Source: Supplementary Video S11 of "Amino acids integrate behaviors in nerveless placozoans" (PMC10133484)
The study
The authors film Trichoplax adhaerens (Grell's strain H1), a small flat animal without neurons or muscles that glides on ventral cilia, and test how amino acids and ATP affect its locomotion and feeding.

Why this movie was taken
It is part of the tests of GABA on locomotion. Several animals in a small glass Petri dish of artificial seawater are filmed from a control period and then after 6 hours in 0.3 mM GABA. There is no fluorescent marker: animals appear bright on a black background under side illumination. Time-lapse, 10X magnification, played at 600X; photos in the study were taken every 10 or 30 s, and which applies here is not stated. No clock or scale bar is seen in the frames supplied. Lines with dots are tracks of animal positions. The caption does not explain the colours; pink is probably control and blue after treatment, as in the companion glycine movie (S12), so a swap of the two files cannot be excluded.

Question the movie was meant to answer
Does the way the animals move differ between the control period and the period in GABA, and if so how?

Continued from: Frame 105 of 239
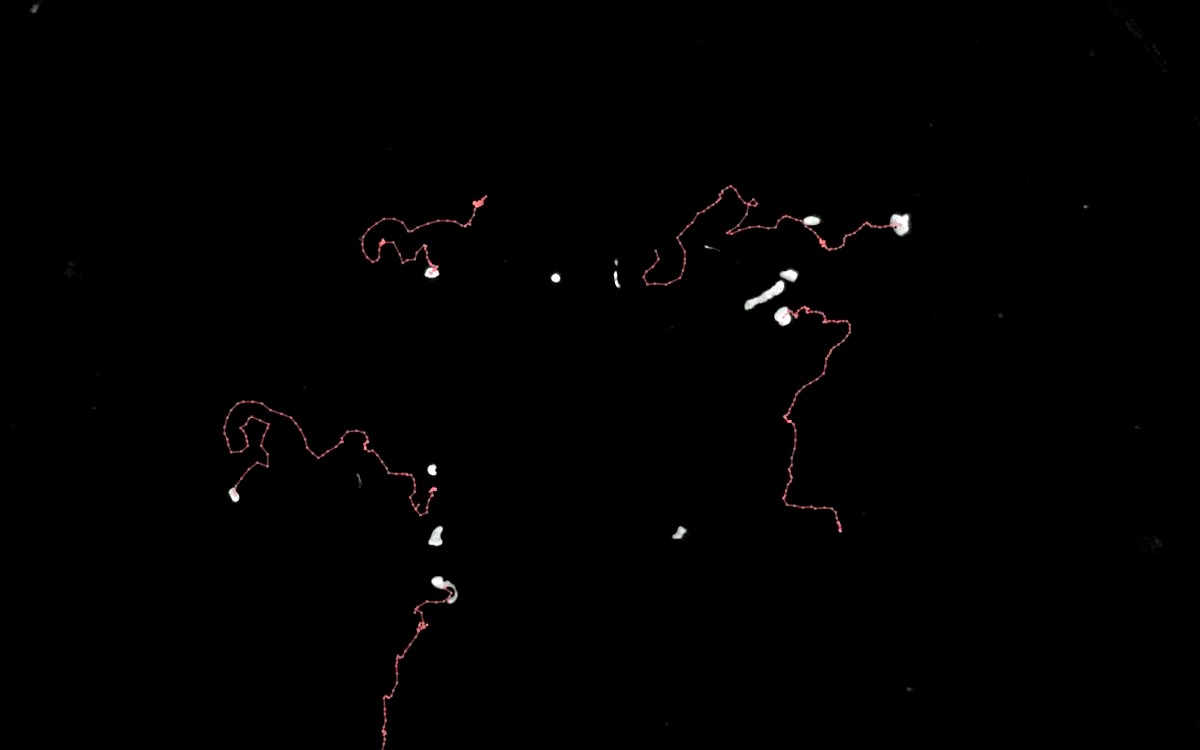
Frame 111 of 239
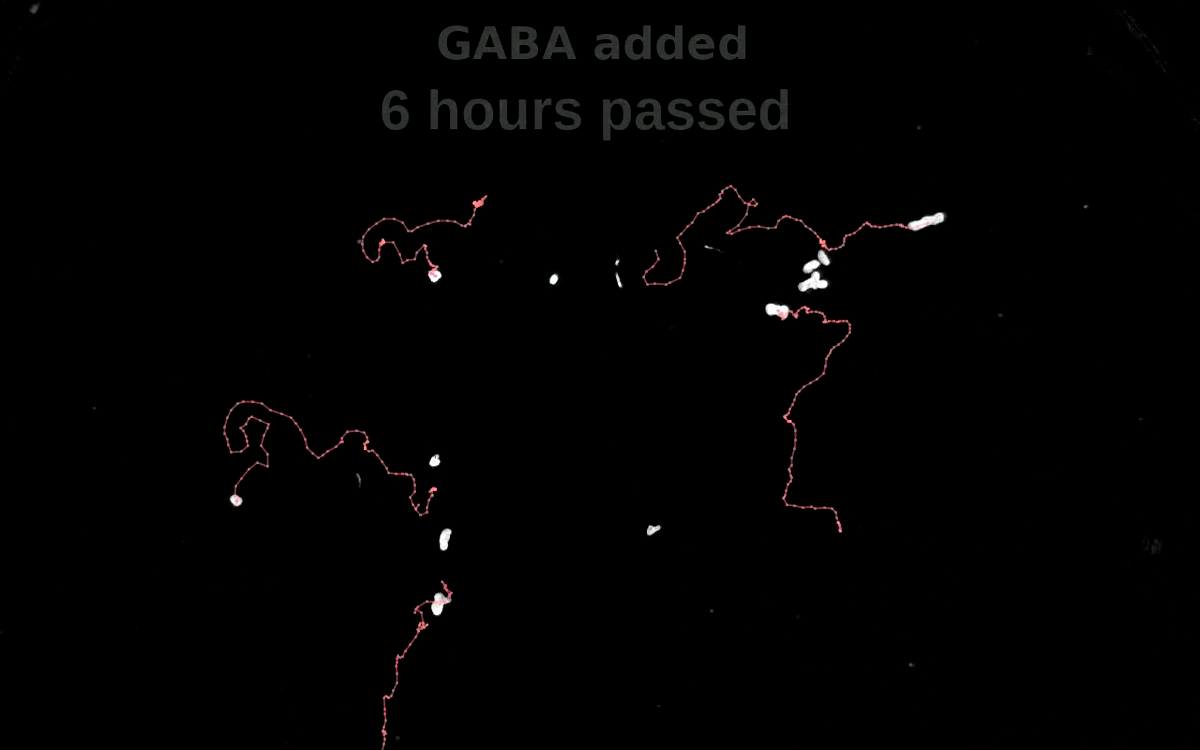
The control record is ending. The caption announcing six hours in GABA fades in while the animals and tracks continue without a jump, so these shapes are still baseline behaviour, not a GABA response. It also supports the tracks so far being controls and the file being the GABA one.

The animal from the lower edge reverses its front and rear. Its thin tail thickens while the bright end that had been leading thins to a strand, until the whole body gathers at the former tail. Cilia there have probably won the pull, and tissue moves along the joined sheet toward them; this again shows that the leading end is not fixed.

The large upper animal changes from a lobed body into a narrow strip and glides away along its long axis, probably as its ciliated regions settle on one heading. The large untracked animal does the reverse: its strip shortens and forks close to smaller neighbours, one of which has just approached. Contact or secreted signals might contribute, but its regions losing agreement would look the same. The right-hand animal lengthens from its near-disc, and the lower-left one rounds up.

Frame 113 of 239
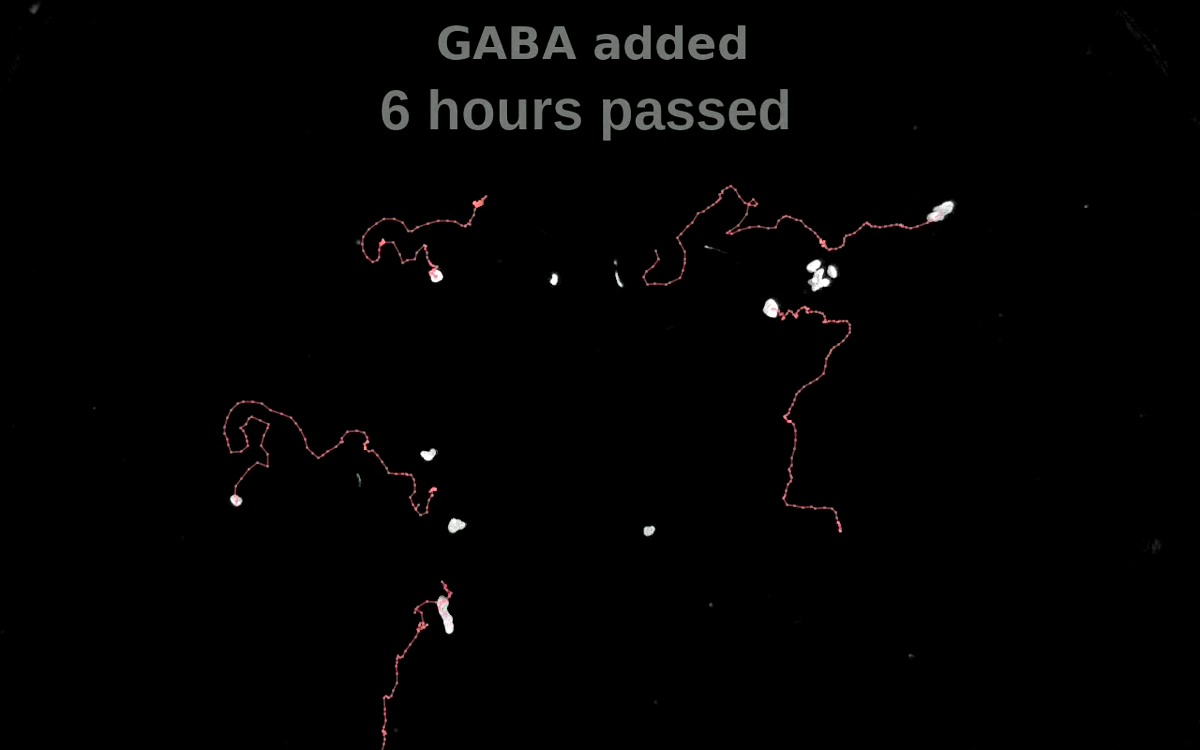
The animals are still in the control record, since the same tracks continue beneath the brightening caption, and they reshape within one or two frames. If each frame is one photo, that is between about 10 and 60 seconds: too fast for growth, but reasonable for cell contraction and ciliary pulling on a soft sheet.

The large upper animal bends off its line and shortens into a broader, slightly paler body as it covers about half a body length, so it is slowing and turning but has not stopped. The right-hand animal also gathers across its path. The animal from the lower edge does the opposite: one end stays near its track while the other extends away, probably as cilia there pull against a rear that has not yet released. The large untracked animal remains forked as one small neighbour moves down beside it, and both neighbours become more compact; contact effects remain unproven. The upper-left and lower-left animals stay compact and in place.

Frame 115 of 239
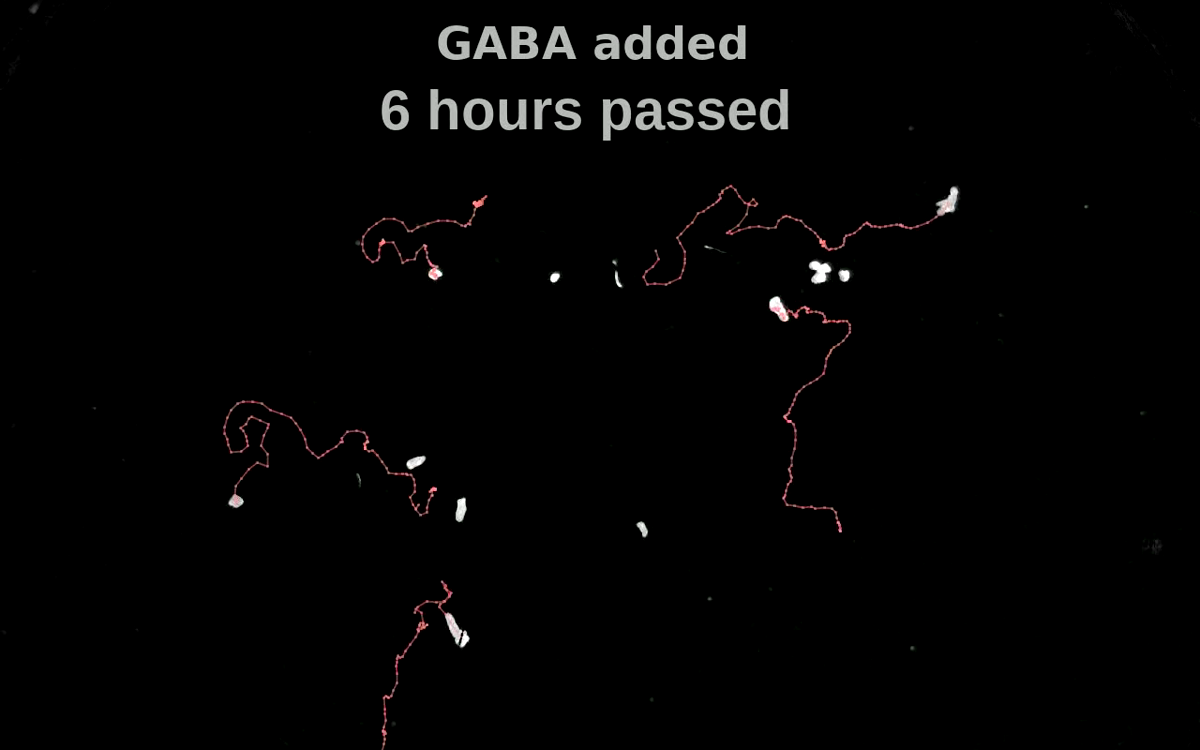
Release of the rear seems to turn local pulling into travel. The animal from the lower edge now withdraws the end that had stayed by its track while its far end advances and splits around a narrow cleft. Cilia at the front have probably overcome the rear's hold, but the two sides of the leading end no longer pull together.

The large upper animal swings its front crosswise to its path while its rear stays near the track, so its broadening led into a turn rather than a pause. The left-of-centre pair lengthen and glide off on different headings, again suggesting independent steering. One small neighbour leaves the large forked animal while the other touches it or lies too close to separate, so proximity does not fix the response. The lower-left animal stays put, slightly broader and paler, perhaps starting to flatten. The tracks still continue, so this remains baseline.

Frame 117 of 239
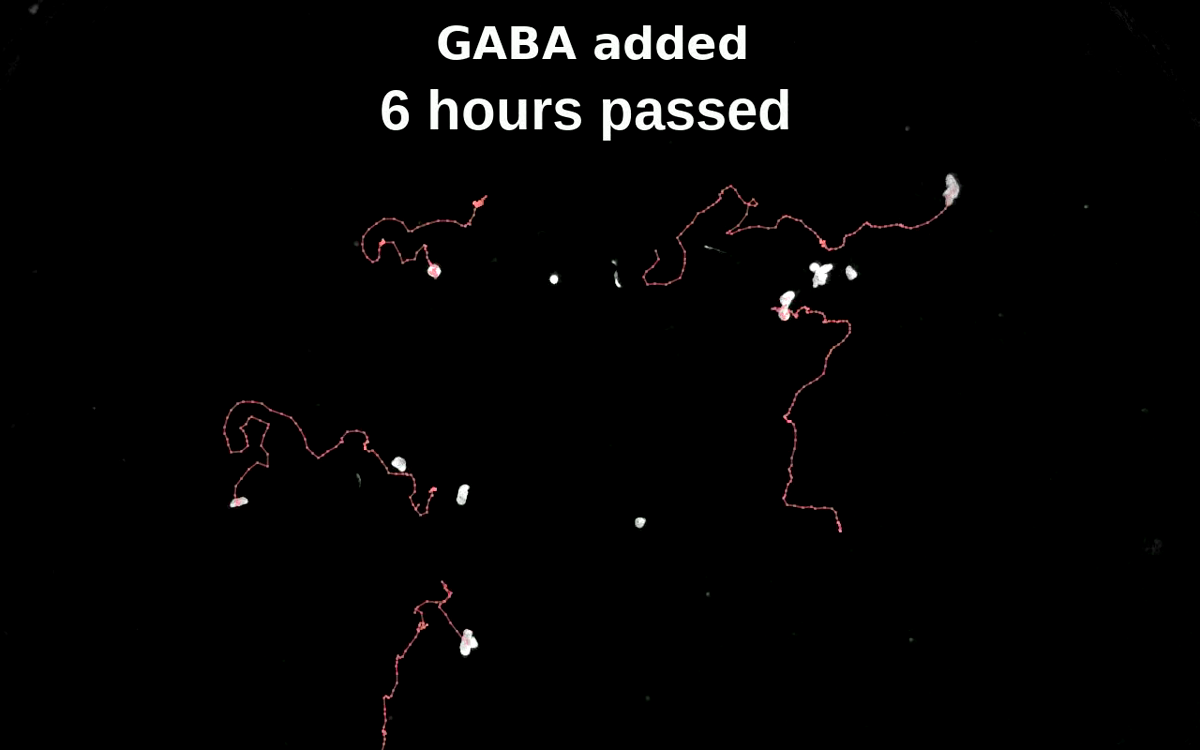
The animal from the lower edge completes the catch-up begun in the last interval. Its rear leaves the track and draws in while the split front advances only slightly, and the cleft gives way to a short, lobed body. Contractile epithelial cells probably gather the sheet once the rear lets go, though continued ciliary gliding at the rear would look similar.

The large upper animal carries on along its new heading at about its previous pace, smoothing into a paler oval as it goes. Its cilia thus keep pushing while the sheet probably thins, another sign that paleness and stopping need not coincide. The lower-left animal narrows into a short strip, which argues against flattening there.

The right-hand animal bends, one end reaching toward the forked animal while the other stays on its track. The left-of-centre pair keep separating, and the smaller one rounds up while still moving, so compactness alone does not mean stopping. The same tracks persist, so this is still baseline.

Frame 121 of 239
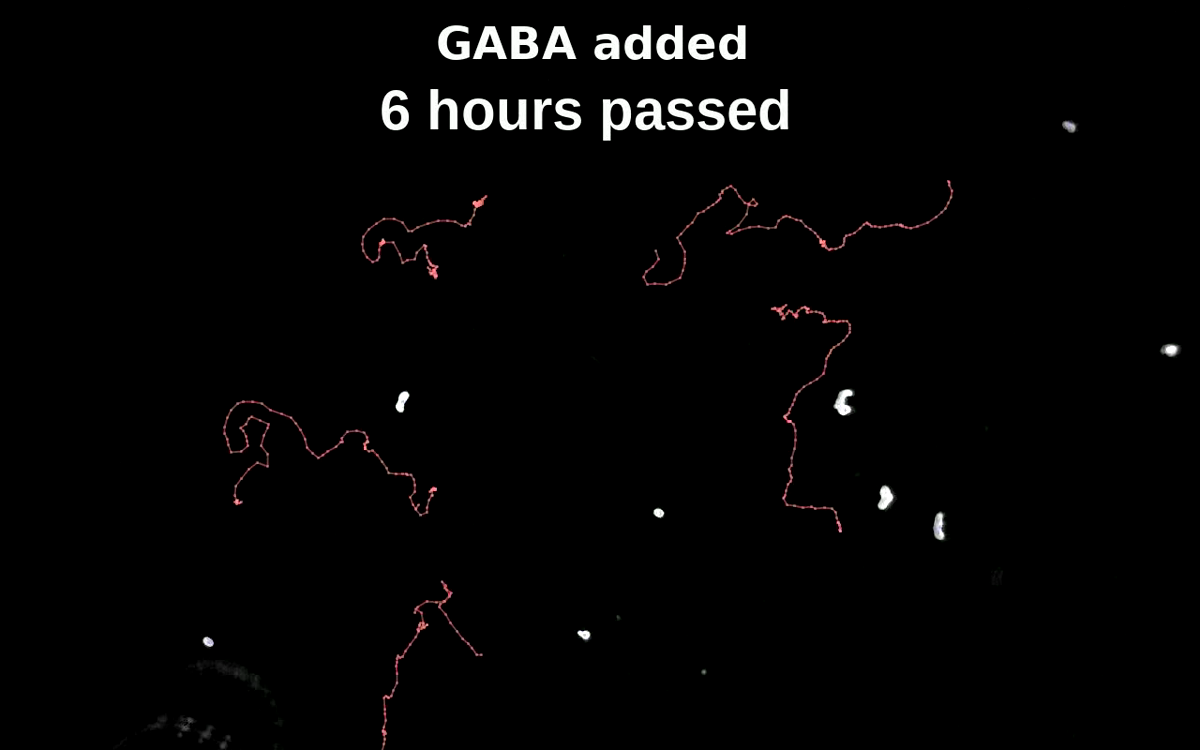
The dish now reaches the animals after six hours in GABA. Every animal changes position at once while the old tracks stay fixed, so this is a cut in time and not a sudden response. It confirms those tracks as control records; individuals cannot be matched across the gap. Most animals now look compact or short, one is curved into a C, and none is widely forked. Compact bodies were common in baseline too, so this single view cannot separate more contraction from a chance moment, and says nothing yet about ciliary propulsion. Fewer animals are in view, perhaps because some glided out.

Just before the cut, the large upper animal nearly stopped while still pale, became lobed, then spread crosswise, probably as its regions began to pull apart. The right-hand animal gathered into a disc while the forked animal drew into a strip as a small neighbour parted from it. Shape switching was thus still individual when the control ended.

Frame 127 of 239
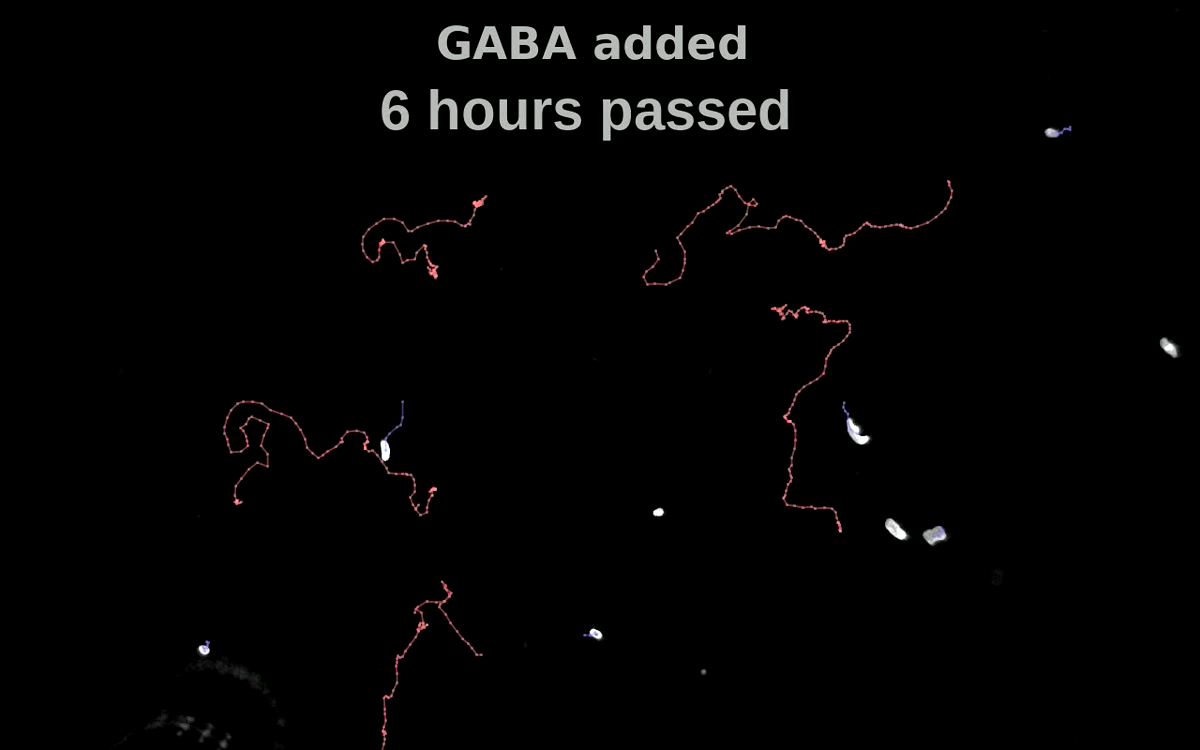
Ventral cilia still propel these animals after six hours in GABA, so the treatment has not abolished gliding. A second set of tracks now starts. The left-of-centre animal travels about two body lengths, with a bend partway, so its cilia keep a shared heading and can still rotate it. The upper-right animal also makes a short run.

Reshaping persists too. The C-shaped animal opens out, becomes briefly two-lobed, gathers into a compact body, then lengthens into a curved strip and glides off. Its contractile cells and competing ciliary regions probably still act as in baseline, so the compact look just after the cut was partly a chance moment. Of the two animals beyond it, one lengthens and glides, while the other shortens into a broad, pale body, probably flattening as it slows.

The small animals mostly shuffle or stay put, as some controls did. GABA could still change speed or turning, but these tracks are too short to compare.

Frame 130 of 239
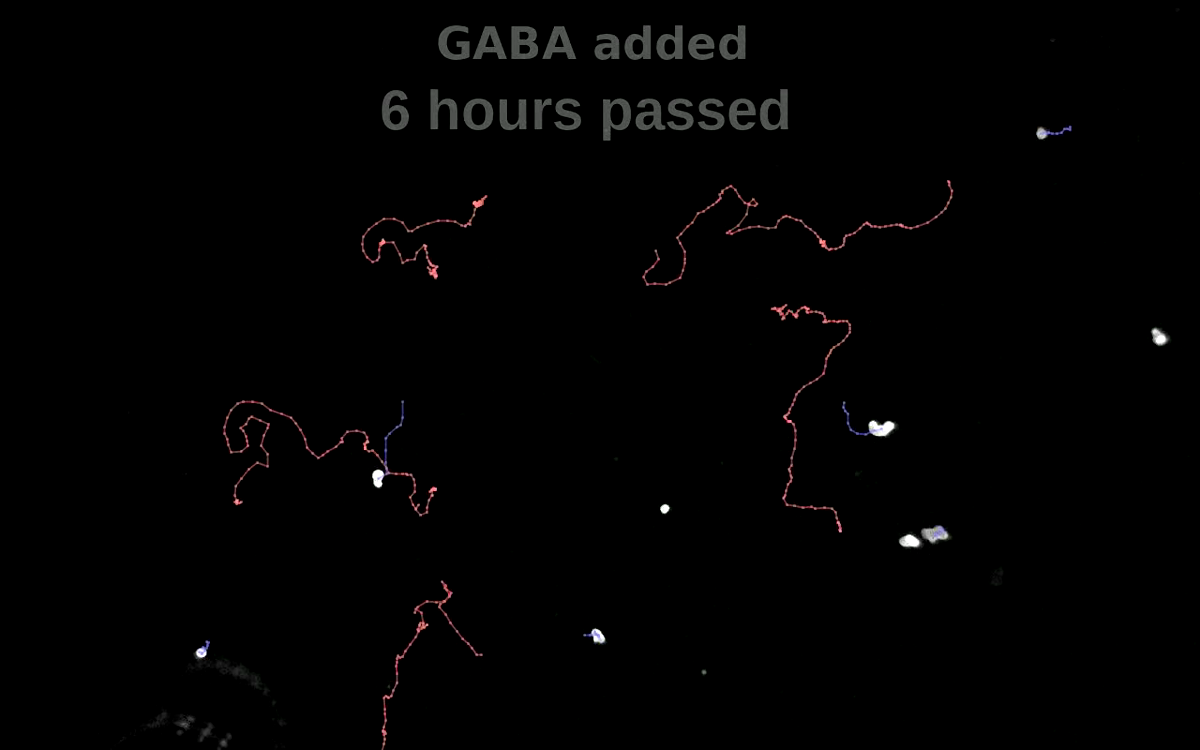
Turning by a leading end continues in GABA, so the cells can still pass a change of heading through the joined sheet. The formerly C-shaped animal sweeps from its downward course onto a crosswise one: its front swings first, the body bends behind it, and then both ends curl up as it shortens into a lobed crescent while still advancing. Probably the leading cilia set the new direction and contractile cells gather the rest, as in baseline. The left-of-centre animal follows a similar order, running straight, bending to one side and drawing into a short two-lobed body, so its cilia are probably losing a shared heading.

The untracked strip shortens as it glides up to its pale, flattened neighbour, which stays put and pale, only changing outline. Close approach thus does not end that animal's pause here. The upper-right animal rounds up after its short run, while the small animals barely move. None of this yet differs clearly from control behaviour.

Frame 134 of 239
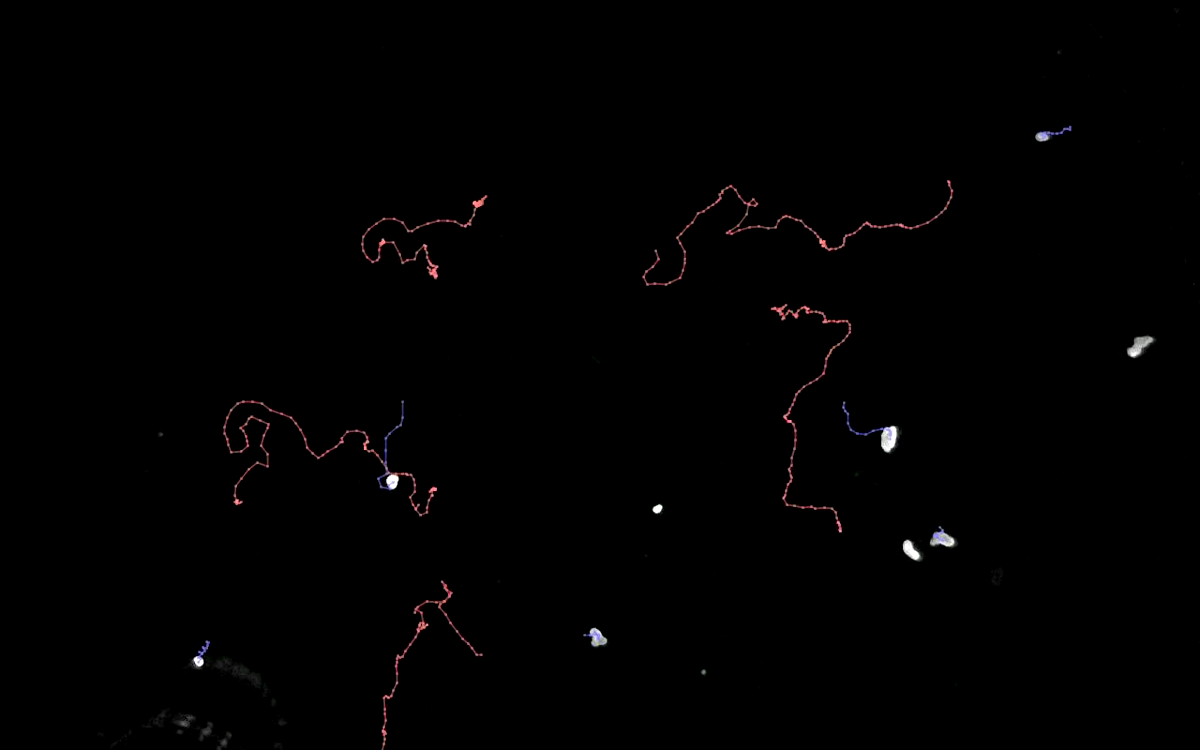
Animals in GABA keep switching individually between travelling and pausing. The left-of-centre animal, two-lobed a moment ago, lengthens obliquely, curls through a tight hook beside its own path and rounds up. Its cilia thus swing the heading around before net travel fades, which refines my reading that they were simply losing agreement. The formerly C-shaped animal nearly stops: it gathers into a lobed, compact body, then stretches across its old course, probably as cilia begin pulling along a new axis.

The far-right animal does the reverse, opening from a compact body into an arch and then a paler strip that shifts inward. Near the centre-right pair, the flattened animal narrows and partly brightens with only a small shift, so shape again recovers ahead of propulsion. Its neighbour rounds, then lengthens crosswise.

The small lower-left animal creeps steadily, so its cilia are still working, though slowly. All these states occurred in control, and the GABA tracks remain short.

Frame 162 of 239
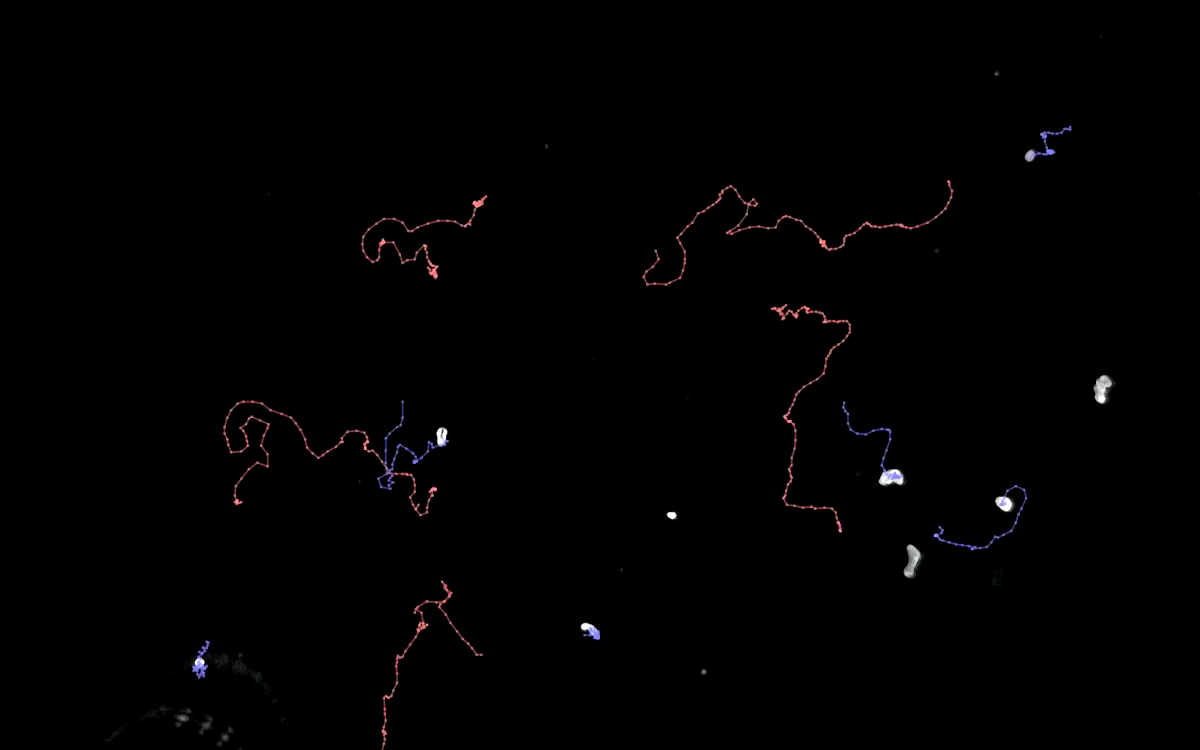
Ventral cilia can still hold a long, smoothly turning heading in GABA, so neither sustained propulsion nor coordinated steering is lost. The formerly flattened animal of the centre-right pair brightens, glides off along a wide arc, then tightens into a hook and doubles back compactly inside its own path. It recovered shape before speed, as in control. Its neighbour stays behind, turns pale and lobed, then draws into a narrow strip, which again suggests individual switching.

The formerly C-shaped animal runs briefly along its new axis, then stops and alternates between compact and two-lobed outlines; its contractile cells probably keep acting while its cilia give little net push. The left-of-centre animal leaves its hook in a zigzag of short runs, probably re-choosing its heading repeatedly.

The small lower-left animal's steady creep did not last: its crowded points now show shuffling within about a body length. The lower central animal also only reshapes in place. Controls showed both extremes, so a GABA effect remains unproven.

